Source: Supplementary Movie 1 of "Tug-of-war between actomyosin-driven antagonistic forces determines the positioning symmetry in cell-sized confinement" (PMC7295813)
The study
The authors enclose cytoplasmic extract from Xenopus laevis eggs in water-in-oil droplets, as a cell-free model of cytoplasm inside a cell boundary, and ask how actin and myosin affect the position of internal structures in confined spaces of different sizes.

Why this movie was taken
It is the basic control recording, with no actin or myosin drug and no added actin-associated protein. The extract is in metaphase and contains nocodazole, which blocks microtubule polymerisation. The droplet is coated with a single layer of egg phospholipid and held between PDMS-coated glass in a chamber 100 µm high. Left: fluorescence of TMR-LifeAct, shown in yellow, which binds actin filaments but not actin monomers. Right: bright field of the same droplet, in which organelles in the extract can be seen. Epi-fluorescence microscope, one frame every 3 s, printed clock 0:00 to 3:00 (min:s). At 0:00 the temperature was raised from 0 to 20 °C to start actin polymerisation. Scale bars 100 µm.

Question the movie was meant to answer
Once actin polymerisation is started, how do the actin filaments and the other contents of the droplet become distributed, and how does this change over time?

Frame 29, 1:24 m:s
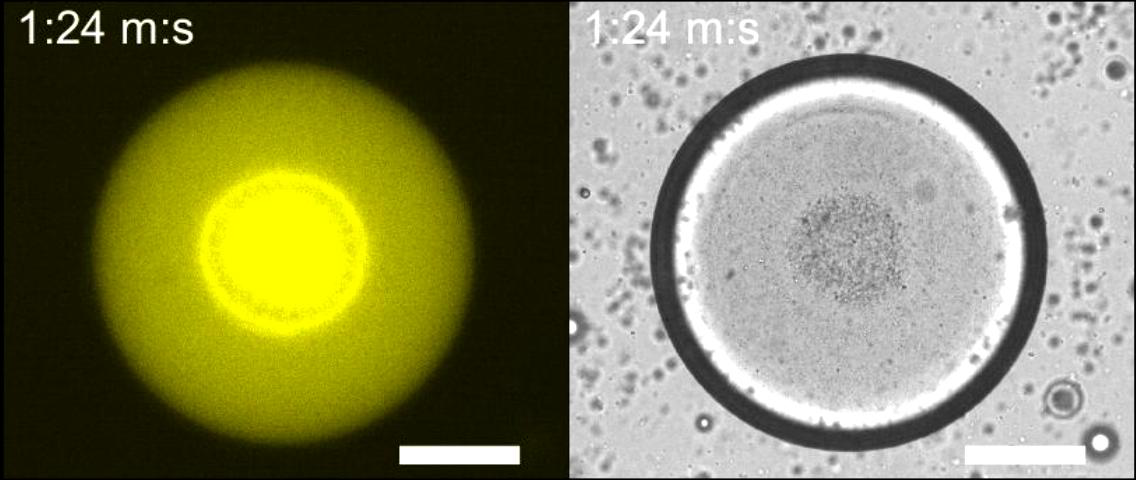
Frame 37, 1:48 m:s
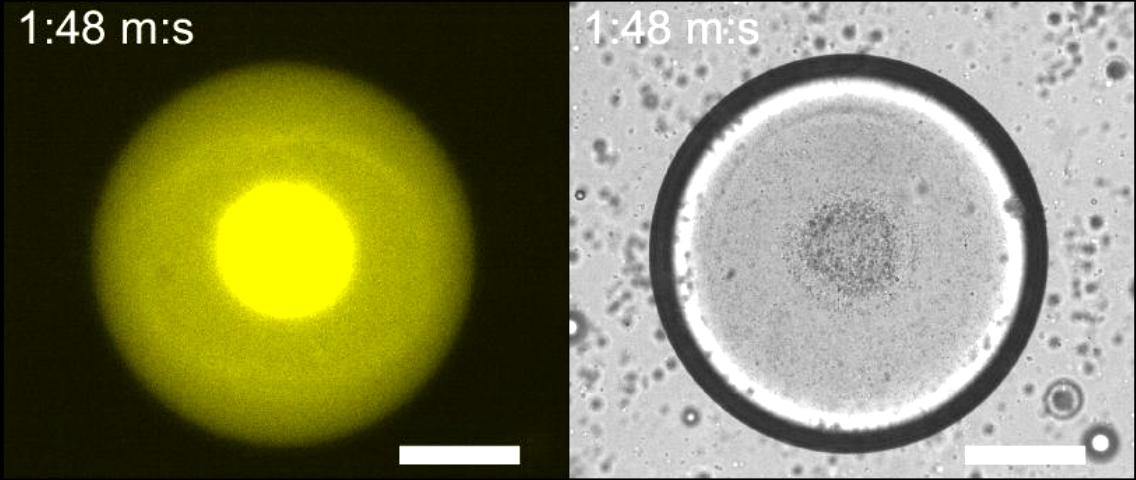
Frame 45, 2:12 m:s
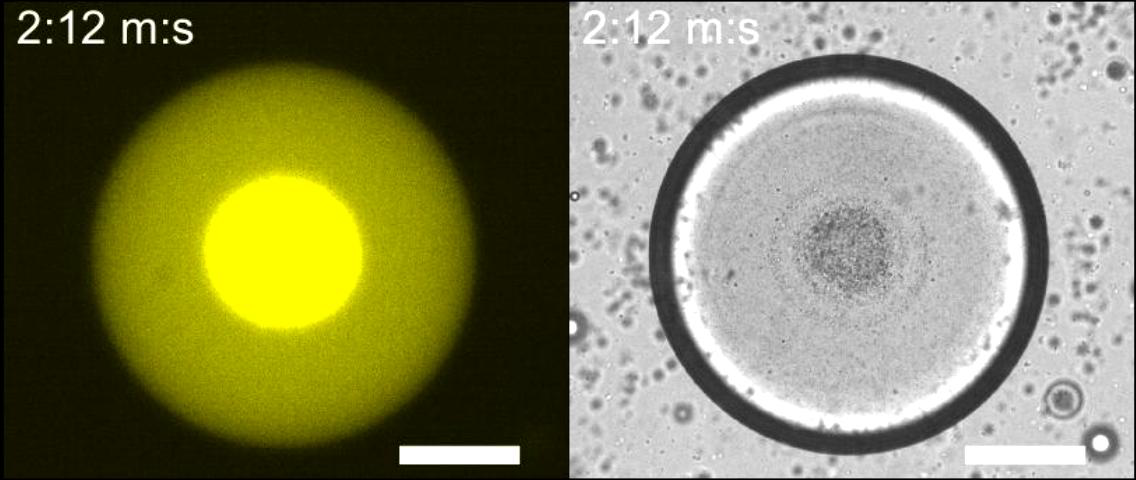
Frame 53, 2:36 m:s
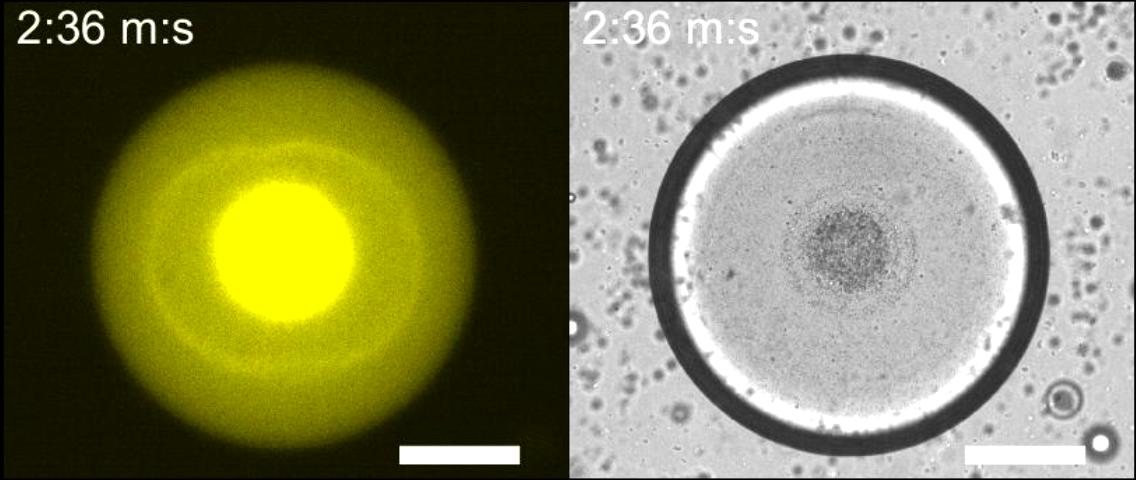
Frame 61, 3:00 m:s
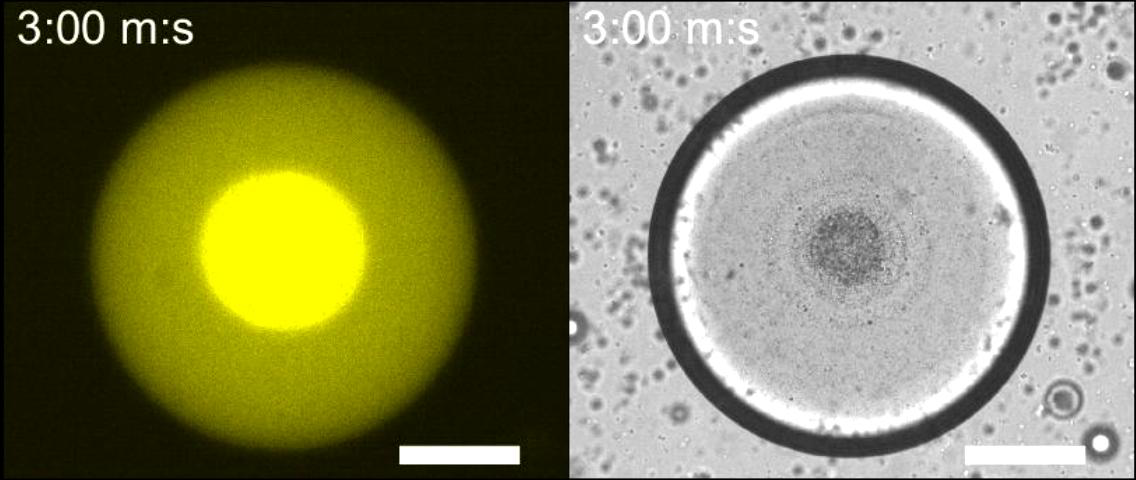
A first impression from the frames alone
The actin shell becomes broader and more diffuse with each wave. Frames show the second wave as a narrow, sharp LifeAct rim with a dim gap to the core (1:21-1:24). The third is wider (2:03), and the fourth is a broad, fainter band which almost fills the gap at 2:48 and reaches the core with no sharp rim at 2:54. The notes describe timing and size, not this change in profile. Probably compaction is moving from a thin trailing edge into the whole annulus, as if each new network is less strongly contracted, less crosslinked, or less synchronous. Together with slower travel of the last wave this could be ageing of the actomyosin cycle (energy, crosslinker or monomer use) or adaptation towards steady inward flow. Bleaching could lower brightness but should not by itself widen the ring.

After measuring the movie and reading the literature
Later actin rings look wider, but measure the same
In one filmed droplet of frog-egg extract, three successive contracting actin rings look broader by eye, but their measured width does not increase; only the last stretch of the final ring loses contrast with the gap inside it, for a reason that could not be tested.

First, what is missing. The core is clipped, the movie is wide-field, and there is one droplet with three usable waves. The cause of the appearance therefore cannot be tested here, and ageing was not tested by any perturbation.

When warmed, the extract's actin gel contracts into a bright core; rings then form near the droplet edge and run inwards. The first reader saw waves 2 to 4 become broader and more diffuse. The visual impression is real: the gap closes in wave 4 and no separate rim is left.

It is not a progressive widening. I tracked the outer edge at 180 angles, straightened it and averaged. Full width over a temporal-minimum baseline does not increase from wave 2 to wave 4 at 3 of 3 radii; at ~81 um it is 16.8, 15.1 and 16.0 um. A second width measure shows wave 3 slightly wider at two radii, within error. The outer edge sharpens, and the rim is not fainter.

What falls is contrast with the gap: 37%, 27%, 8% of rim height at ~81 um. But the core has grown and the gap has shrunk from 28.6 to 22.8 um. With radius and gap both matched, wave 4 keeps its contrast in 2 of 3 bins. In the closest bin it falls to 0.20±0.04 against 0.32-0.34, and poor matching does not explain this. So a late loss of contrast in 1 wave stands, cause unknown.

Results against my reading: the halo-subtracted interior ratio rises through all three waves; near 81 um the per-pixel ratio also rises (0.50, 0.59, 0.62), though it is flat or falling at larger radii. In Movie 6, calyculin waves 2 to 4 rise (0.67, 0.83, 0.92 at 83-86 um), while wave 1 (0.76 at 92 um) does not fit, and rims weaken with wave number. The Movie 6 control is flat between waves 2 and 3 (0.70, 0.72), with wave 1 most diffuse. In Movie 2 width has no trend for ~50 min; after that interior ratios are higher, in few weak rings. The fourth wave here is slower (2.4 against 3.2-3.3 um/s).

The paper comes close: Supplementary Fig. 4 contrasts actin on and inside the ring, and the review file debates this against droplet size. I found no comparison of successive waves, but the image of Supplementary Fig. 6 and several other figures remain unopened.

Conclusion: a growing clipped core with less circular rings is the best account (inferred, ~60%). Late co-contraction of the annulus is the main rival (~25%), needing unsaturated optical sections of many droplets.

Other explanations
1. The annulus co-contracts with the rim late in wave 4 (~25%). For: the residual; halo-subtracted interior/rim ratio 0.40/0.53/0.69 at ~81 um; per-pixel baseline at ~81 um 0.50/0.59/0.62 at 12 um and 0.12/0.15/0.18 at 20 um inside; slower wave 4. Against: at larger radii the per-pixel ratio is flat or falls (0.69/0.63/0.63 at 89-92 um), as does the matched one (0.78/0.72/0.67 at R 90-102); one wave of one droplet.
2. Ageing of energy, crosslinker or monomer (~7%). For: wave 4 slower; rim excess falls with wave number in Movie 6 (calyculin 0.42/0.37/0.34 near 63-66 um; control 0.17/0.16 for waves 2 and 3 near 98 um); in Movie 2 rim excess falls 0.085 to ~0.06 and interior/rim rises to ~0.22 after 50 min (4 and 6 rings). Against: the main movie's rim is not fainter; waves persist >90 min. No perturbation tests it.
3. Tilt or curvature of the shell in z (~6%): the core/shell is curved in side view (Movie 9). Untestable in wide-field.
4. Focus drift or bleaching (~2%): sharpness stable, outer edge sharper.

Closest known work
Nearest: PMC7295813 (source, opened). Same: rim versus inside-ring actin density, in apparently the same movie's wave 3. Differs: compares droplet sizes, not successive waves. What is left as new is only the late loss of contrast in wave 4 (1 wave, 1 droplet), cause unknown.
PMC13639344 (2026 review, opened at passages): waves for over two hours, described as a dynamic steady state; no wave-to-wave width in those passages. It cites Sakamoto 2023 Phys Rev Res, which I could not open.
PMC7173961 (opened at passages): extract droplets with persistent contraction, incubated 10-15 min to reach steady state; no successive-ring comparison in those passages.
PMC5783953 (active elastomer theory): seen in search only, not opened.

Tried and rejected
Circular averages smear oval rings. Edge tracking failed at f51, which was left out. The halo-subtracted mid-gap ratio rose strongly, but its band moves with gap size and the trend is not robust to a per-pixel baseline or matching. The first Movie 2 analysis used a wrong centre and found 3 rings; redone, it gave 66 detections. Simple peak detection in Movie 6 found waves usefully only in the calyculin row, so edge alignment was used; Movie 6 control wave 4 and calyculin f33, f47, f49 matches are unreliable and were not used. CK666 and Y27632 rows were not measured by edge alignment. Phalloidin Movie 8 was only viewed at spaced frames.

